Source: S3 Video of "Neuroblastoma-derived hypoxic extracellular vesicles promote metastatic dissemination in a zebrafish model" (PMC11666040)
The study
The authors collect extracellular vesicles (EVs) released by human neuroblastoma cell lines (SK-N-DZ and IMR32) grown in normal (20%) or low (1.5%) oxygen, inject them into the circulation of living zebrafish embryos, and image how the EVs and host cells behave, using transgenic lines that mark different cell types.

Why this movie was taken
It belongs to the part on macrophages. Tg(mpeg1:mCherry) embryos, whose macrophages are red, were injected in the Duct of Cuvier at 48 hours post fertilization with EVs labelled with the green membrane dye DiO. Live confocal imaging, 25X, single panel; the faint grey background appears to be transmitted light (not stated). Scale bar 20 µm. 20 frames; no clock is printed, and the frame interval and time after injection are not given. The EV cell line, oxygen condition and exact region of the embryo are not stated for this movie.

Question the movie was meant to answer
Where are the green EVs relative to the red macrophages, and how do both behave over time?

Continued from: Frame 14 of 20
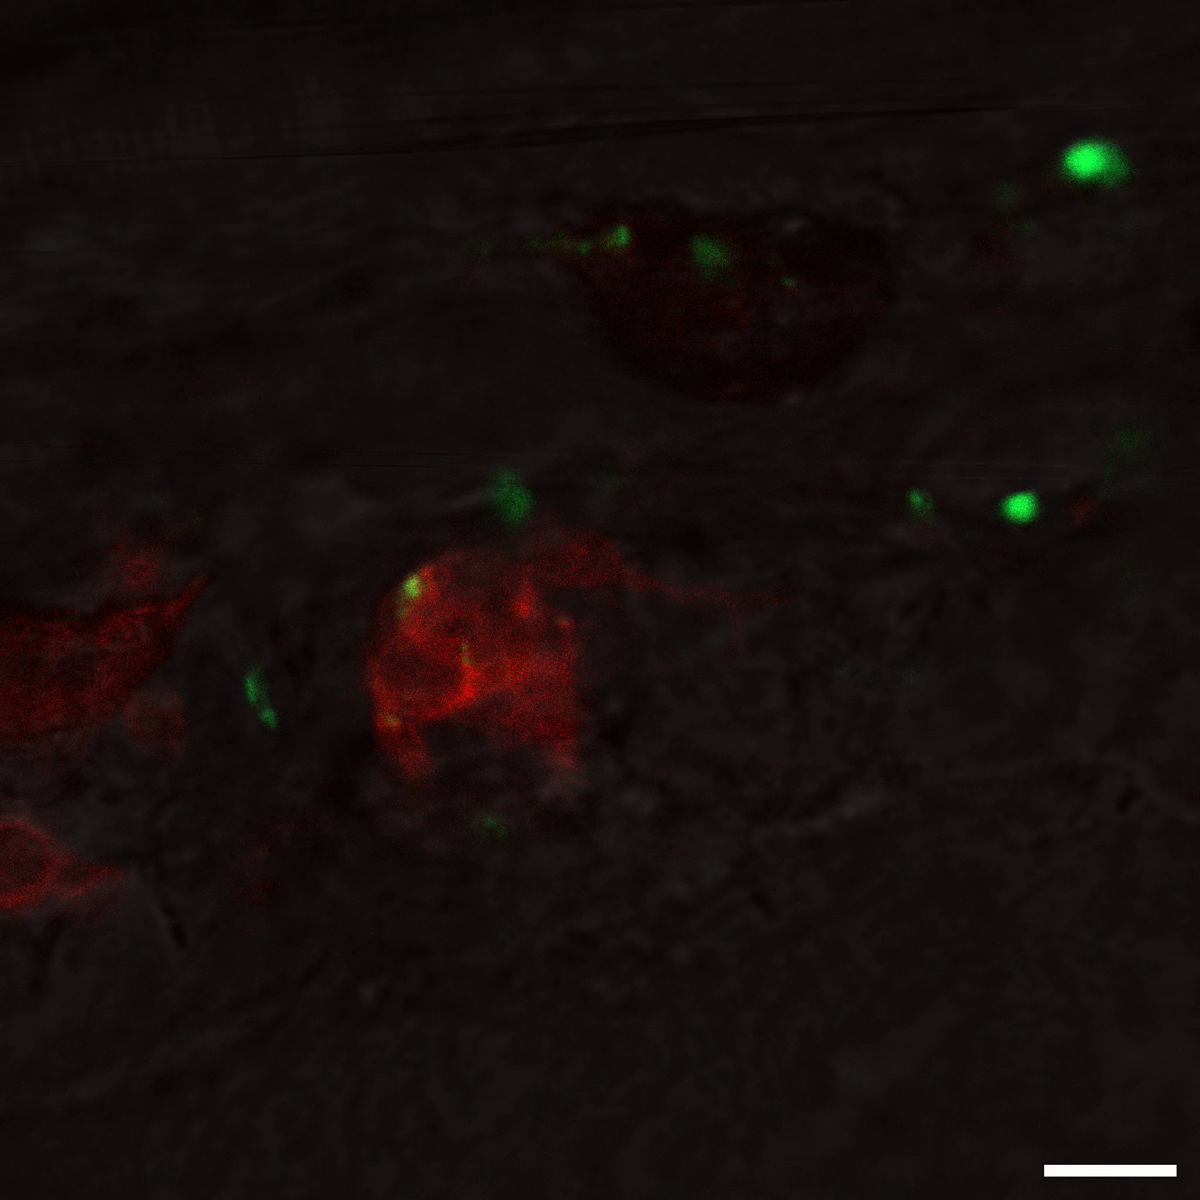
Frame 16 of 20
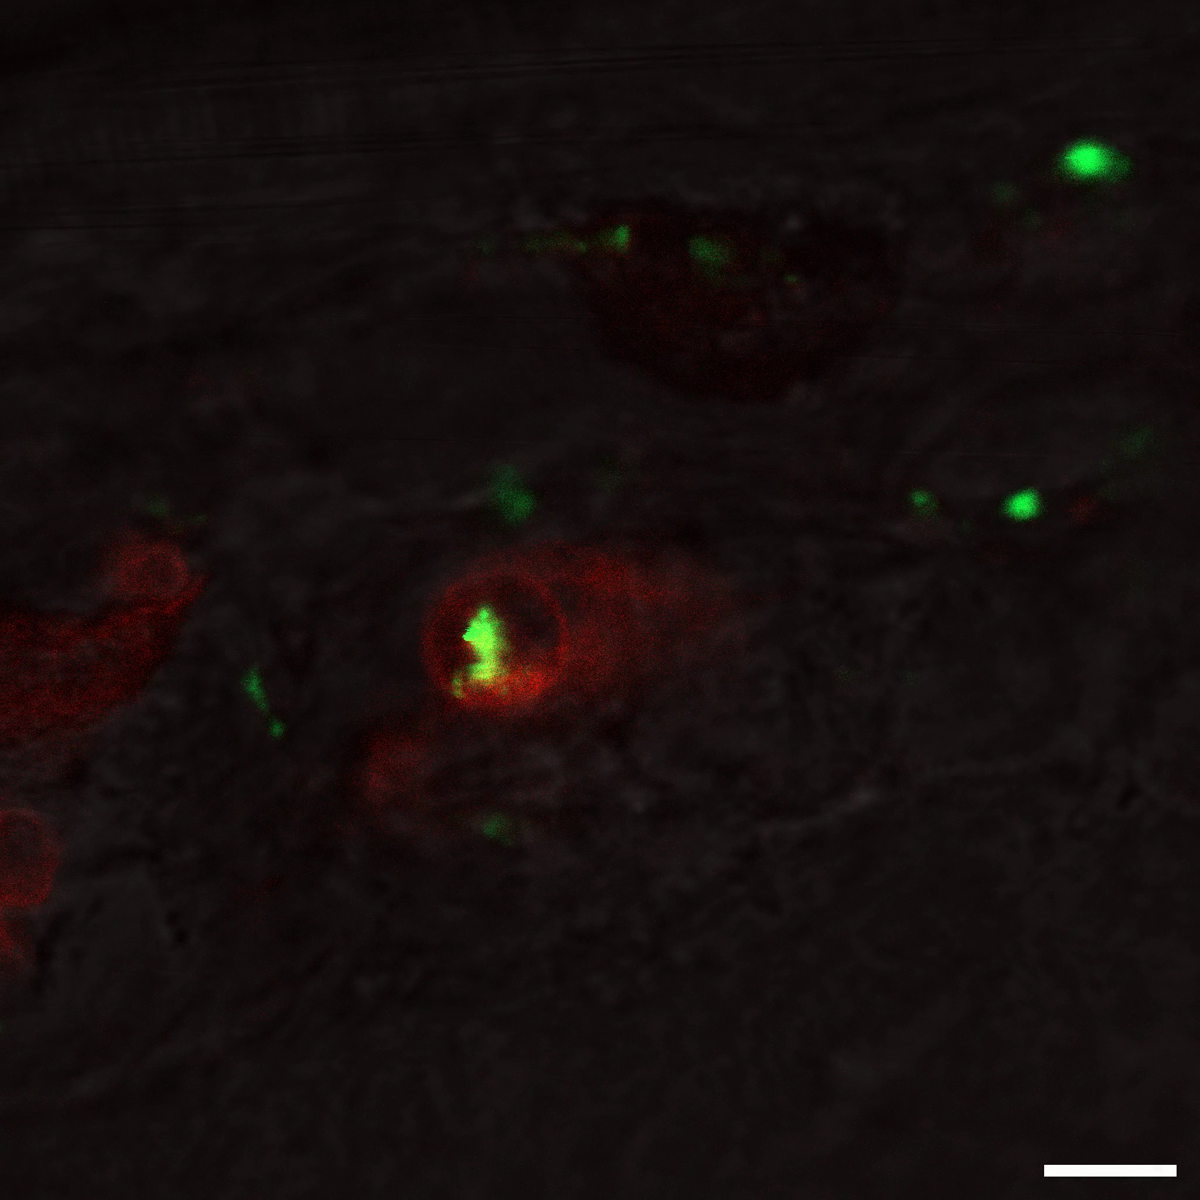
The central macrophage now shows a large, dense store of EV cargo, probably many compartments gathered together. First its small DiO bodies brighten while an mCherry-poor rounded space opens beside them. Then a mass about 14 µm long appears within a rim about 20 µm across, partly in the dark space and partly over the cytoplasm at its base. Its total DiO signal about equals the highest sum seen earlier from the cell's scattered bodies, and the nearby outside clusters all remain. It is therefore more likely earlier cargo coming into focus and clustering than a fresh meal. The rim suggests thin cytoplasm around a giant vacuole, though an engulfed, EV-bearing cell or a folded lobe could look alike.

The macrophage also reverses, pulling its front back about 9 µm and leaving faint mCherry behind. Its two arms are gone and the punctum below them is uncaptured, weakening the phagocytic cup idea.

The second macrophage forms a smaller rimmed lobe without visible DiO along the pigment cell's edge, so such hollow shapes need not reflect EV uptake. The third withdraws its pointed process and rounds up.

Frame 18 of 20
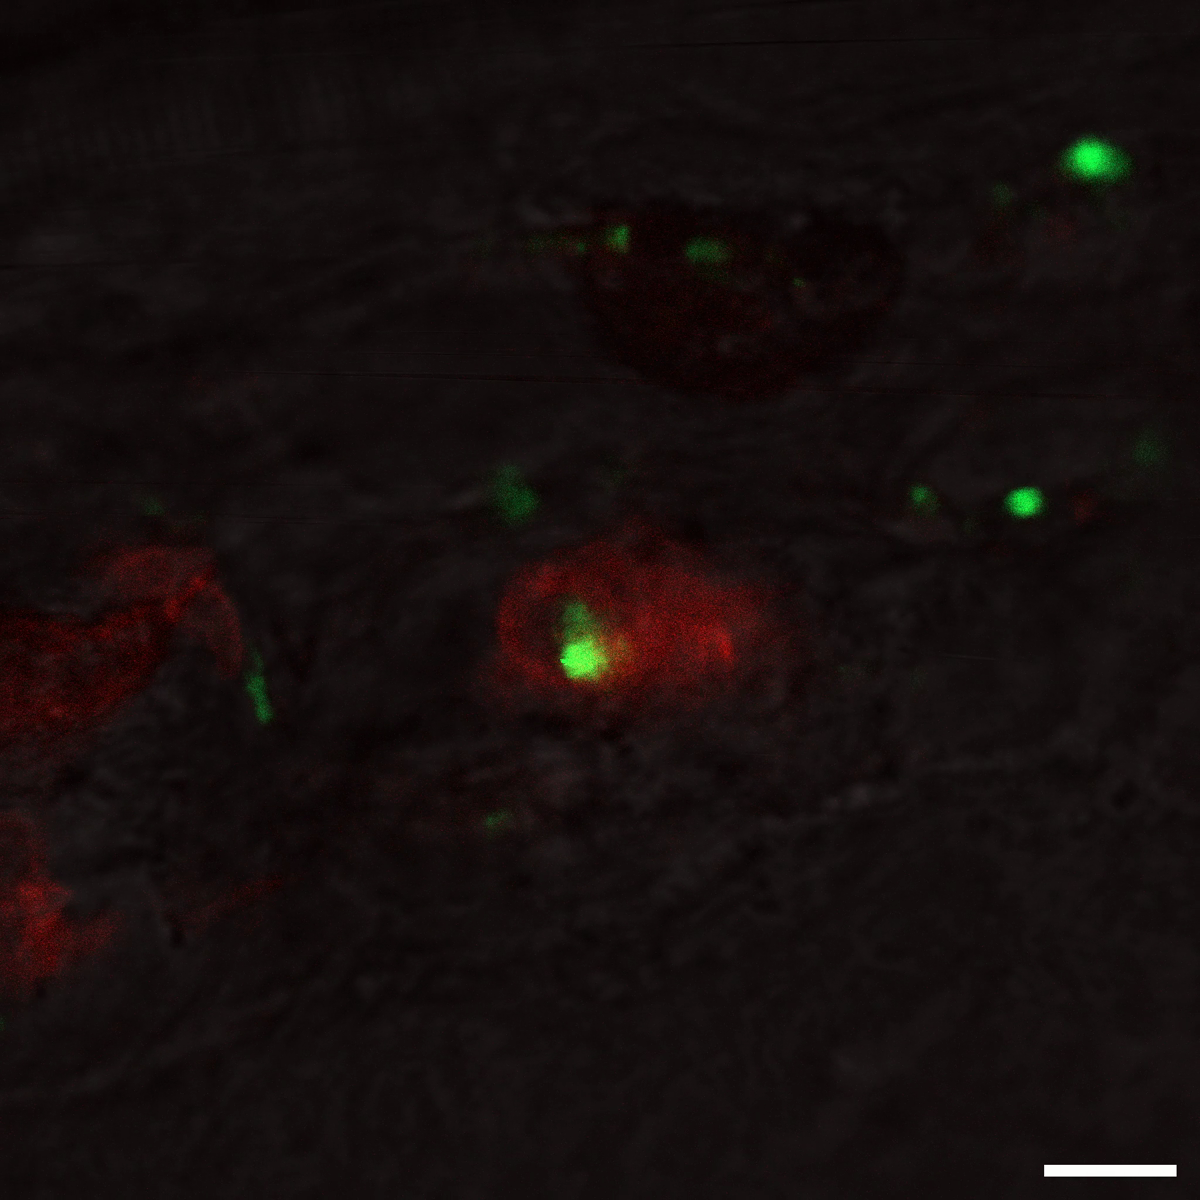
The central macrophage is withdrawing from the pigment cell and the second macrophage with its large EV store on board, the strongest evidence yet that this cargo is internal. Its near edge pulls back about 11 µm while the DiO mass travels about 15 µm the same way, and the outside clusters barely move. The lower lobe fades as a pointed process appears on the far side, then blunts, as expected if contraction at one end accompanies protrusion at the other.

The cargo also changes from a ragged column to a compact bright body with a dimmer patch above. Compartments may be clustering or fusing, probably gathered by microtubule motors, though tilt could look similar. The mCherry-poor space narrows and its rim thickens, so a vacuole may be shrinking or being viewed at another level.

The second macrophage bends a thin-rimmed, curved lobe around the tip of the pigment cell until it appears to touch the EV streak, whose two spots have joined again. This contact could precede capture, but no uptake is visible. The third macrophage spreads again with an irregular edge.

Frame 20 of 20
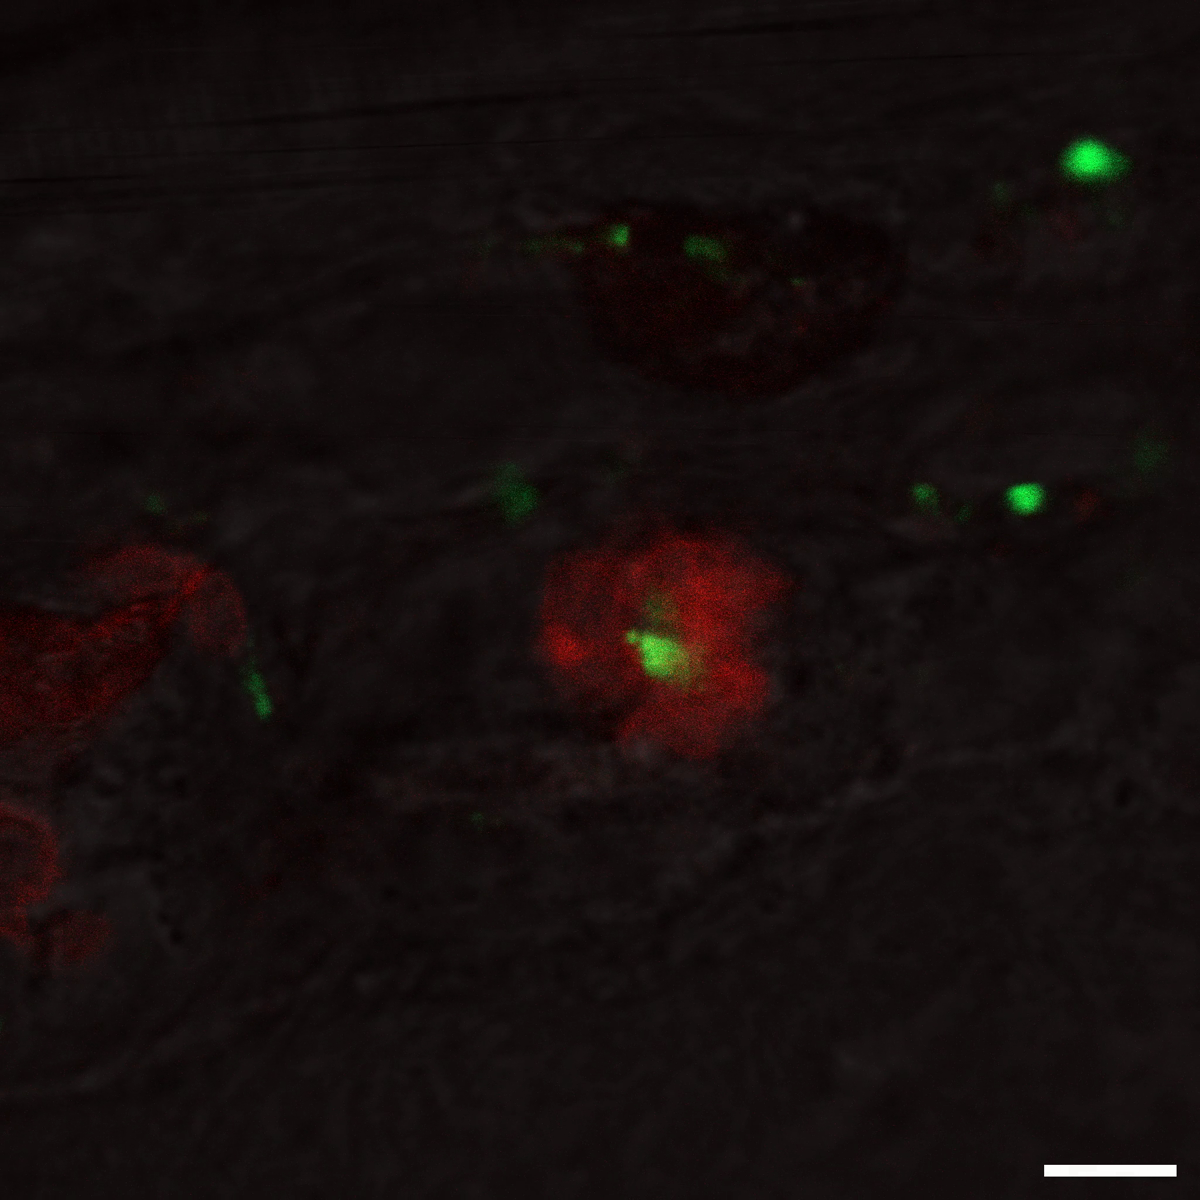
The central macrophage keeps pulling away from the second macrophage and brings its EV store to its own centre. The near edge retracts about 7 µm while the DiO mass advances about 11 µm over two similar steps, so the cargo also shifts within the cell. Rear contraction probably drives the cell, with cytoplasmic flow or microtubule motors adding to the cargo's movement. A brief pointed extension gives way to a broad lower lobe, and mCherry fills much of the former dark space, so the thin rim was more likely a changing fold or vacuole than an engulfed cell. A small DiO knob appears on the mass and persists, perhaps a docked or separating compartment.

The second macrophage's lobe presses against the EV streak, slightly overlapping its end, then draws back a little without visible capture. The third macrophage forms a hollow lobe lacking DiO. Both pigment cells have stayed fixed while the macrophages crawled around them.

The movie supports retention of EVs inside a motile macrophage, but shows no clear uptake event or digestion.

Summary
Macrophages clear particles from in and around vessels by engulfing them into vacuoles, which normally mature towards lysosomes. They carry this cargo as actin protrudes one edge and contraction pulls in another. No clock is given, so times are frame numbers.

In frame 1 the central macrophage already has several DiO-labelled EV bodies, including a ring, within its outline. Through frames 3–6 these move and rearrange as the cell changes shape, while outside clusters stay nearly still. The cell contracts through frame 9, and by frame 12 it has pushed a lobe towards a second macrophage and its cargo has left view, probably by leaving the focal plane. DiO returns by frame 14, and a large mass appears beside an mCherry-poor space in frame 16. In frames 18–20 the cell withdraws and the mass moves to its centre. A second macrophage reshapes its lobes around a fixed, light-absorbing cell, probably a pigment cell, from about frame 8. A third enters by frame 12. Most outside EV clusters persist throughout.

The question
The movie answers this partly. EVs lie both within and outside macrophages. Frames 1, 6, 16 and 20 show DiO within the central macrophage's outline, and its movement with the cell in frames 3 and 18–20 makes internalization likely, although a single plane cannot prove it. Most outside clusters hardly move, even when a macrophage lies beside them, and some line a probable pigment cell. The macrophages repeatedly extend, retract and reshape. The central one contracts away from the second until about frame 8, shifts about 25 µm towards it by frame 15, then returns about as far. The second touches an EV streak in frames 18–20. No frame shows a complete capture. The disappearance by frame 12 and return by frames 14–16 fit focus changes better than digestion, so the cargo's fate remains unknown.

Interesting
Scattered EV bodies (frames 1–6) give way to one dominant central mass (frames 16–20) with a similar total DiO signal. This fits gathering or fusion of existing phagosomes, perhaps near the microtubule-organizing centre. In cultured macrophages, large phagosomes move persistently towards the nucleus, mainly by dynein [PMC5719076]. Confidence is moderate, because hidden cargo enters the plane. Fast z-stacks with lysosome and microtubule reporters, with and without brief nocodazole, would test it.

Macrophages form hollow, thin-rimmed lobes with DiO (frame 16) and without it (frames 12, 16 and 20). These could be macropinosomes, other large vacuoles or folded sheets. Confidence in the shapes is high, but low in their identity. A membrane reporter, fluid-phase dextran and uninjected controls would help.

The held cluster beside the central macrophage loses about two-thirds of its DiO signal by frame 20 without moving. Clusters on the probable pigment cell, away from any macrophage, fade by about half to three-quarters, while one other cluster does not fade. Slow focus change, bleaching or loss of dye within the tissue therefore explains the fading at least as well as nibbling by the macrophage, for which confidence is very low. Z-stacks with an endothelial reporter, and comparison with macrophage-depleted embryos, would separate these.

